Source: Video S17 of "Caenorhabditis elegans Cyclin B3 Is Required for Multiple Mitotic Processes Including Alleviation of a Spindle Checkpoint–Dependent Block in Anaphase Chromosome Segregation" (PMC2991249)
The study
The authors deplete CYB-3 by feeding hermaphrodite worms bacteria that express cyb-3 double-stranded RNA, and film early embryos carrying fluorescent markers to test what this cyclin does in cell division.

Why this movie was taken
It follows a spindle assembly checkpoint protein together with the chromosomes in a living one-cell embryo from a cyb-3(RNAi)-treated mother (strain OD110). Green is GFP::MDF-2, the worm Mad2 checkpoint protein, which is known to be recruited to unattached chromosomes; red is mCherry::histone H2B, marking chromosomes. It is a single panel with both channels merged; a companion movie shows GFP alone, and others show control(RNAi) embryos. Spinning disk confocal, 60x lens, 1 µm z-sections. The methods give 30 s between images for live imaging, so 16 frames would cover about 7.5 min if every time point is kept. Playback is 2.5 frames/s. No clock or scale bar is visible in the frames seen; embryo orientation is not stated.

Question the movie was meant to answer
Where is GFP::MDF-2 relative to the chromosomes over time in an embryo depleted of CYB-3, and how do the chromosomes behave?

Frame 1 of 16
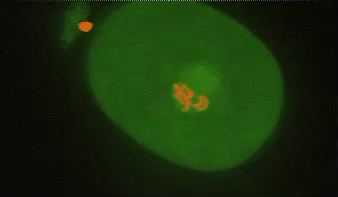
The cell is a one-cell *C. elegans* embryo entering its first mitosis. In a normal embryo, the egg and sperm pronuclei meet, their chromosomes condense, the nuclear envelopes become permeable, and centrosomal microtubules capture the holocentric chromosomes, whose kinetochores run along their length. Unattached kinetochores recruit Mad2 (MDF-2), which helps build an inhibitor of the anaphase-promoting complex. Attachment stops that signal, letting the complex trigger sister separation and cyclin destruction. CYB-3 activates Cdk1, so its depletion tests whether this B-type cyclin is needed for chromosomes to attach, satisfy the checkpoint and separate.

Here the chromosomes are already condensed: mCherry::H2B marks distinct curved threads, not yet aligned on a plate. GFP::MDF-2 fills the cytoplasm but is up to about 1.5 times brighter in a zone of two joined lobes, which the GFP-only recording of this embryo shows more clearly. One lobe surrounds the sharp threads; the other holds only faint histone signal. They are probably the two touching pronuclei, with the second chromosome set out of focus, as a control embryo shows a similar paired zone just before envelope breakdown. MDF-2 is diffuse within the lobes and does not trace the threads, so the embryo is probably in late prophase, before clear kinetochore recruitment. The compact histone-positive body outside is probably a polar body.

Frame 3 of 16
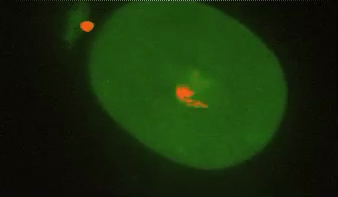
The embryo is moving into prometaphase: its nuclear barrier is opening, and spindle microtubules are probably beginning to gather the chromosomes. The MDF-2-rich zone loses nearly half its area in two frame steps, about a minute if images are 30 s apart, as expected when pronuclear MDF-2 escapes through a permeable envelope. A control embryo with the same markers loses its zone at about the same rate, so this step is not obviously slowed.

MDF-2 does not simply fade, though. In the GFP-only recording, the remaining signal draws in over chromatin and its peak rises to about 1.6 times the cytoplasm. The brightest part lies over the fainter histone patch, probably the second pronucleus's chromosomes outside the focal plane; the sharply focused clump has less. This fits the first recruitment of MDF-2 to unattached kinetochores, while some could still be trapped pronuclear protein.

Over the same interval, the separate histone threads pack into a dense clump with a narrow band running off it. Microtubule capture and continued condensation could both contribute, though rotation or a focus shift could exaggerate the flattening. Clump and band do not form one straight plate, so alignment is incomplete.

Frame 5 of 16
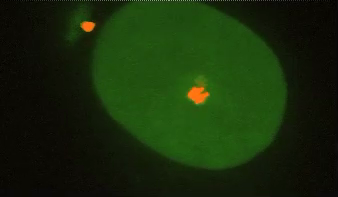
The spindle is probably gathering the chromosomes in prometaphase: the narrow band seen earlier shortens to a small knob, then joins the main clump, leaving one mass of mCherry::H2B with a notched outline. Since the merged mass lies between the clump's and band's former positions, microtubule capture and motor-driven movement could have pulled the two groups together, though rotation through the focal plane may contribute. The fainter histone patch shrinks against the mass, as if the second chromosome set were joining it. The mass is still a lump rather than a straight metaphase plate, either because congression is unfinished or disturbed, or because a plate is seen obliquely.

MDF-2 now accumulates on the chromosomes themselves. Strong histone signal hides this in the merged picture, but the GFP-only recording of the same embryo shows bright, uneven MDF-2 over both the mass and the adjoining patch, peaking at about twice the cytoplasm. Over the in-focus chromatin, enrichment rises from about 1.3 to 1.5 times the cytoplasm. Since this builds after the pronuclear MDF-2 has dispersed, it is probably recruitment to unattached kinetochores, though no kinetochore marker is present to prove it. No sister separation is visible.

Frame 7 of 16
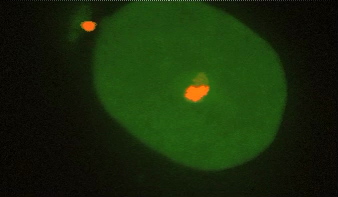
The spindle appears to be holding the chromosomes together without separating the sisters. The mCherry::H2B mass loses its notch, rounds up, then broadens into a short, thick bar, all probably within about a minute. Microtubules pulling chromosomes toward a common plane could do this, but such quick changes in outline also fit the whole group turning. No two sets move apart, so the embryo probably remains in prometaphase or an early, poorly ordered metaphase.

The adjoining patch enlarges again and carries clearer histone signal, which strengthens the idea that it is chromatin outside the focal plane or not yet gathered into the main mass.

MDF-2 stays concentrated on this chromatin. In the GFP-only recording it covers both mass and patch and forms a few bright spots and short streaks, peaking at about twice the cytoplasm. Streaks rather than an even coat fit kinetochores running along holocentric chromosomes. A control embryo with the same markers has only a fading cloud around its plate shortly before anaphase and no such bright spots, so checkpoint protein is being kept on the chromosomes here. That makes an active checkpoint likely, but the images do not measure its output.

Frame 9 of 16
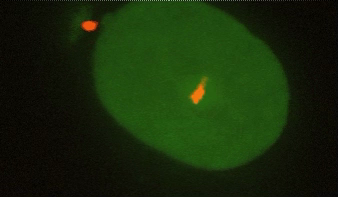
The spindle now seems to be arranging the chromosomes into a rough metaphase plate. Within about a minute, the thick mCherry::H2B mass narrows to a bar lying roughly across the embryo's long axis, as expected for a spindle along that axis. Balanced microtubule pulling could do this, though the plate turning edge-on probably contributes. The adjoining patch thins into a faint tail in line with the bar, which supports its being chromatin, either still joining the plate or part of the plate outside focus.

MDF-2 narrows with the plate. In the GFP-only recording it forms a bright line along the bar and into the tail, peaking at just over twice the cytoplasm. Alignment is therefore not clearing MDF-2 from the chromosomes. In other work, dynein normally walks Mad2 off attached kinetochores along microtubules (PMC3411242), so either these kinetochores are not properly attached or this removal is failing.

The sisters have not separated. A control embryo with the same markers separates them about five frames after its pronuclear MDF-2 begins to disperse, and published one-cell embryos take about 130 s from envelope breakdown (PMC3411242). This embryo is eight frames past the same landmark, about four minutes at 30 s per frame, so anaphase already looks delayed.

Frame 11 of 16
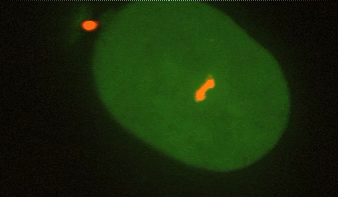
The spindle still holds the sisters together, and the chromosomes have not settled into a stable, flat plate. The mCherry::H2B bar first broadens into a bent mass with fainter histone signal filling its concave side, then within one frame step becomes a longer, narrow bar with thickened ends and only a trace of the faint tail. That reversal is probably mostly the plate tilting or wobbling through the focal plane. Uneven microtubule pulling could cause such tilting.

MDF-2 follows the chromatin through both views. In the GFP-only recording it covers the whole broadened face, including the fainter histone in the concavity, then becomes a bright line along the narrow bar. Its enrichment over the histone signal stays near 1.7 times the cytoplasm in both frames, so the changing outline is not loss and regain of the protein. Two very faint MDF-2 patches also begin to show farther out along the probable spindle axis, perhaps near the poles.

If frames are 30 s apart, about five minutes have passed since pronuclear MDF-2 began to disperse, twice the interval a control embryo needs to reach anaphase. With MDF-2 still on the plate, a checkpoint that stays on is a likely reason for the delay, though the images alone cannot show it is the cause.

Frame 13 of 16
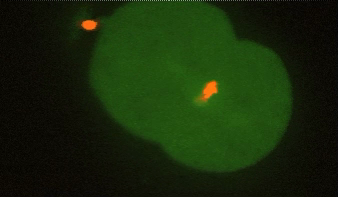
The embryo has started cytokinesis without separating its sisters. A furrow indents opposite sides of the cortex and deepens over two frame steps, yet mCherry::H2B remains a single irregular mass. In other work, furrowing requires Cdk1 activity to fall, allowing RhoA to assemble a contractile actomyosin ring, so the cortex is probably leaving mitosis. It does so late: a control embryo with the same markers furrows about seven frames after pronuclear MDF-2 begins to disperse, and this one after about eleven. Anaphase is thus more than delayed; chromosome separation is uncoupled from cortical exit, as if CYB-3 were needed for separation but not for triggering the furrow.

The mass lies close to the furrow plane, mostly within the smaller, probably posterior, daughter. The ring could trap chromatin or leave the daughters with unequal shares.

MDF-2 remains strongly on the chromosomes as the furrow forms, peaking at more than twice the cytoplasm in the GFP-only recording. The small patch at one end of the mass is the continuation of that band onto fainter, probably out-of-focus chromatin, rather than a separate accumulation. In the control, no such enrichment remains on the separated chromosomes when furrowing begins. Checkpoint protein can therefore stay on the chromosomes even while the cortex exits mitosis, which is unlike normal exit.

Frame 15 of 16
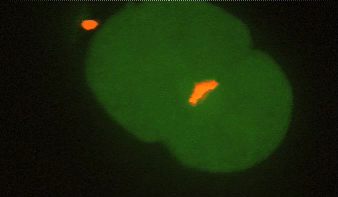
The embryo remains in cytokinesis with its chromosomes in one piece, but the furrow makes little inward progress. Its two indentations stay about equally far apart, while the larger lobe bulges and the furrow line tilts, as uneven cortical contraction pushing cytoplasm could produce. The ring may be slow or weak, but an interval of probably a minute cannot show that it has failed.

The mCherry::H2B mass first tightens into a rod, then becomes a longer, bent strip. It lengthens more along the furrow than across it, so this is not sisters being pulled apart; chromosome rotation or cytoplasmic flow could explain it. As the furrow line tilts, the chromatin comes to lie on it and slightly toward the larger daughter, rather than mostly in the smaller one. Cutting or trapping therefore becomes more likely.

MDF-2 stays on the chromatin throughout. In the GFP-only recording it runs along the rod and onto the fainter chromatin at its end, partly as two parallel streaks, then covers the bent strip at an unchanged level, still more than twice the cytoplasm at its peak. The small end patch disappears because the chromatin there comes back into the main strip, not because MDF-2 is lost. Weak patches on either side, probably spindle-pole regions, fade but do not vanish. Chromosome-bound MDF-2 thus shows no sign of the clearance that accompanies normal exit.

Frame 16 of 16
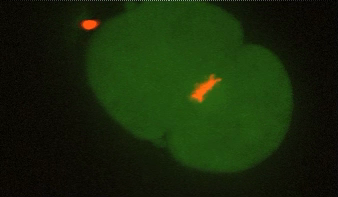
The embryo is still trying to divide with its sisters unseparated. The two indentations sharpen into clefts, with small cortical folds at one, but the span between them barely changes, so the contractile ring is folding cortex more clearly than it is closing. The movie ends before division succeeds or fails.

The mCherry::H2B strip straightens along the furrow line and frays into short prongs at both ends. Spindle microtubules pulling sisters in opposite directions could splay the ends, but protruding chromosome arms or a slight rotation would look similar. No two sets move apart, so the chromatin stays in the furrow's path.

MDF-2 still lines this strip in the GFP-only recording, with a weaker haze on the smaller daughter's side. Its enrichment over the chromatin drops to about 1.4 times the cytoplasm, from nearly 1.7. This could be the beginning of removal, but the histone signal is also dimmer in this one frame, so a focus change may explain it.

Across the movie, CYB-3 loss leaves checkpoint protein on unseparated chromosomes while furrowing goes ahead. This fits published reports that CYB-3-depleted embryos fail to clear checkpoint proteins from kinetochores (PMC3411242) and that their arrest needs the checkpoint (PMC7660922); this movie alone does not test that dependence.

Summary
In mitosis, microtubules attach to chromosomes. Unattached kinetochores recruit MDF-2 to restrain the anaphase-promoting complex, whose activation normally triggers sister separation and mitotic exit. At 30 s per frame, this embryo starts (0 min, frame 1) with condensed chromosomes and MDF-2 enriched in two joined lobes, probably the pronuclei. By 1 min (frame 3) the zone has lost nearly half its area, fitting envelope breakdown, and the chromosomes cluster. From 2 to 4 min (frames 5–9) they merge into a rough plate while MDF-2 accumulates on them to about twice the cytoplasmic level, seen clearly in the GFP-only recording of the same embryo. At 5 min (frame 11) the plate still tilts, keeps its MDF-2, and the sisters remain together. The cortex begins to furrow at 5.5 min (frame 12) although the chromatin is one mass. The furrow then hardly advances through 7.5 min (frame 16), with MDF-2-bearing chromatin in its path. The movie ends before division succeeds or fails.

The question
The movie answers largely when read with its companion. Chromosomes condense, gather and roughly align, but no two sets separate through frame 16, even with a furrow from frame 12. MDF-2 is first pronuclear (frame 1), then gathers on the chromosomes (frames 3–5) and stays there through frame 15, dipping only in frame 16, when focus may have changed. Bright histone signal hides this in the merge, leaving only fringes and end patches. In the control embryo, MDF-2 is a cloud around the chromosomes that fades by anaphase and is gone from them when the furrow forms. CYB-3 depletion therefore goes with persistent chromosomal MDF-2, probably at kinetochores, though no kinetochore marker is shown. Whether the checkpoint imposes the block needs its removal: in a companion embryo lacking both CYB-3 and MDF-1, two chromosome sets do move apart.

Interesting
First, MDF-2 stays on a roughly aligned plate (frames 8–15). Dynein normally strips Mad2 from attached kinetochores, and CYB-3 loss is reported to compromise this (PMC3411242). I am confident of the retention, less of its cause, since poor attachment would look the same. Imaging dynein, tubulin and a kinetochore marker, and cutting attachments, would separate the two.

Second, the furrow forms while the sisters stay together and MDF-2 remains on them (frames 12–16). It is late, about eleven frames after pronuclear MDF-2 starts to disperse against seven in the control. A cyb-3(RNAi) embryo in a companion movie also furrows around an undivided plate. Cdk1 activity may fall at the cortex while separase stays inhibited. I am confident of the uncoupling, less of its mechanism. Imaging securin, separase and CYB-1 would test it.

Third, the furrow divides the embryo unequally, with the larger part, about 60% of the visible area, beside the probable polar body, which usually marks the anterior. Polarity and furrow positioning may therefore survive CYB-3 loss. I am moderately confident, as orientation is not stated. Imaging PAR-2, spindle poles and myosin would test this, and longer filming would show whether the trapped chromatin is cut or the furrow regresses.

